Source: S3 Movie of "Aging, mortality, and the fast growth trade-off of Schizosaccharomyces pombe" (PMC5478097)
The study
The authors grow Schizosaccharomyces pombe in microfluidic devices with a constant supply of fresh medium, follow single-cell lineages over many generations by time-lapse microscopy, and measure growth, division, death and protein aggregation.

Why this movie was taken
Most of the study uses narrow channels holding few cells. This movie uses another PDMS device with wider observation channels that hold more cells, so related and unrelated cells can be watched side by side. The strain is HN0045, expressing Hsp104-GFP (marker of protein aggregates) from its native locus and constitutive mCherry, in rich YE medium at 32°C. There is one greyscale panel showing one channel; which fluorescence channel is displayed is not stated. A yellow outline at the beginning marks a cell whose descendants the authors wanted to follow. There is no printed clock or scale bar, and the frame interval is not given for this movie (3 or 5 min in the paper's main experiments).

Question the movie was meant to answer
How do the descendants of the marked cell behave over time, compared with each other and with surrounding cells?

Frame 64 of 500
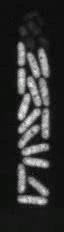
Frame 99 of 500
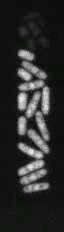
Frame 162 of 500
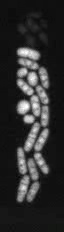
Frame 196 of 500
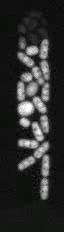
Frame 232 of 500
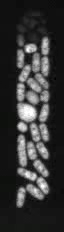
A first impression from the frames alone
Delayed onset: all four cousins slow together only after two normal-looking divisions. Seen: the marked cell divides near frame 36 and both daughters divide by about 76-81 in step with neighbours. All four granddaughters are then short and wide by 99-115 and do not septate until about 126-164, while adjacent rods keep cycling. Inference: two separately born sister pairs failing in the same generation suggests a latent state set earlier and revealed by a counter, such as dilution of an essential product after gene or chromosome loss, or a self-maintaining harmful state. Random damage in each cell would not be expected to act in the same generation. Local medium is a weak explanation because normal rods touch the affected cells and one affected cousin stayed stout after drifting toward the outlet. The delay before collective failure is more informative than the failure itself.

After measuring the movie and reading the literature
Doomed yeast cousins slow together after normal-looking divisions
In one fission yeast family, all four granddaughters of a cell grow at about half the rate of their neighbours before the family fails, a delayed shared failure that the source paper already reports from this same movie, and the slowing may begin one or two generations earlier than it looks.

What this movie cannot show comes first: the cause is untested, it contains one family, and a fixed two-division lag is therefore untestable in it. Where the paper counts the lag, it is not fixed: 148, 217, 54 and 8 lineages divide one, two, three and four or more times after onset.

What is seen is a shared slowdown. All four granddaughters of the marked cell enlarge at about 0.008-0.0105 per frame, against 0.0185-0.0209 in four of four well-tracked neighbours. The gap remains when cells are compared at the same age, although one neighbour starts slowly (0.0133 against 0.0098-0.0107). Three of four become clearly stout; the fourth, which drifts to the outlet, overlaps its neighbours in width. None simply stops: each makes a septum, between about frames 124 and 165, and divides once more before its progeny round up, balloon or fade.

The earlier generations are not clearly normal. Both daughters are slower than five of five neighbours over whole tracks (0.0133 and 0.0132 against 0.0147-0.0185), and take 39-44 frames to divide against about 36 next door. But they overlap neighbours later in the cycle, and the marked cell is within error of its slowest peer. A graded decline is about as likely as a silent lag.

Common ancestry is the best explanation for this family, at about 0.8. Touching neighbours, and cells from the lineage below on the same wall, grow normally, and the paper's dye images show wide channels being fed. Elsewhere, 14 of 32 narrow channels in S4 Movie contain failures, 11 whole-channel and 3 partial. That supports recurrence, but kinship and position are inseparable there, and the partial cases show that sharing is not universal. Gene loss, dilution and self-maintaining damage all remain inference.

The paper already reports this. Its text cites this movie for a death trigger in a common ancestor. S4F Fig follows these same cells and dates the abnormality to 450 min, and S4G Fig draws a trigger, a small number of divisions, then synchronous death. The nearest independent paper opened, PMC5332158, finds that 66% of last siblings of dying cells never divide, while 20% stay healthy.

What is left as new is a footnote: a possible small growth deficit before visible failure, from one family and two daughters. Measuring growth across many families would settle it.

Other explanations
1. Graded decline from the ancestor onward, as a description of the time course (about 0.5, against a silent lag). For: M 0.0139, D1 0.0133, D2 0.0132, then about 0.01 or less in 4 of 4 granddaughters. Against: daughter rates overlap controls at age 12-25; M is within error of its slowest peer; N = 1 family.

2. Local medium or wall position (about 0.08). For: the family begins on one wall near the closed end, and no position-matched family was measured. Against: touching neighbours grow normally; the lineage below on the same wall is normal; the paper's dye images show wide channels staining like narrow ones.

3. Gene or chromosome loss with dilution, or rDNA damage (about 0.2 as cause, untested). For: rDNA defects preceded death in 40% of dying cells elsewhere (56 of 141). Against: a single loss would usually spare the sister that keeps the copy, whereas both daughters' lines fail here.

4. Independent failures (under 0.05): 4 of 4 cousins against 0 of 4 tracked neighbours. Photodamage raises the death rate by about 20% but does not explain kinship.

5. Segmentation or display artefact (under 0.03): the same masks recover normal growth in neighbours, though short tracks gave unreliable rates.

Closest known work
PMC5478097 (opened): the nearest, and the source. Same movie, same family, same common-ancestor inference and a lag of a few divisions. Left over: growth rate and width per generation in this one family.

PMC5332158 (opened): in narrow channels, 66% (135) of last siblings of dying cells never divided, 14% (29) divided once and died, 20% (40) stayed healthy. It reports normal doubling times in most cells throughout their lifespan. Same: shared fate of sisters. Different: sisters only, not cousins.

PMC5597794 (opened, passages): authors' commentary, cause unknown.

PMC5951408 (not opened): device protocol.

Searches on delayed lethality and lineage-correlated death gave nothing closer.

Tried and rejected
The first trackers merged cells at divisions; those rates were discarded. One-cycle windows replaced them, and tracks under 10 frames (n1, n3, n5, n6, n40c) and the partial mask r2 were dropped. The yellow outline corrupted M's mask; a blue-channel watershed gave a continuous track, with one merged neighbour (r, 0.0420) excluded.

S4 Movie: an automatic bright-pixel threshold mis-dated one channel (bottom x149, a passing bright wave at frame 298, real failure after about 500) and missed partial failures, so the 11, 3 and 18 split is by eye. Kymographs did not yield the number of divisions before failure. Mean brightness in the main movie was not used because the channel and scaling are unknown. The wording of the first submission that later cells at the same place are normal was by eye only and has been removed.

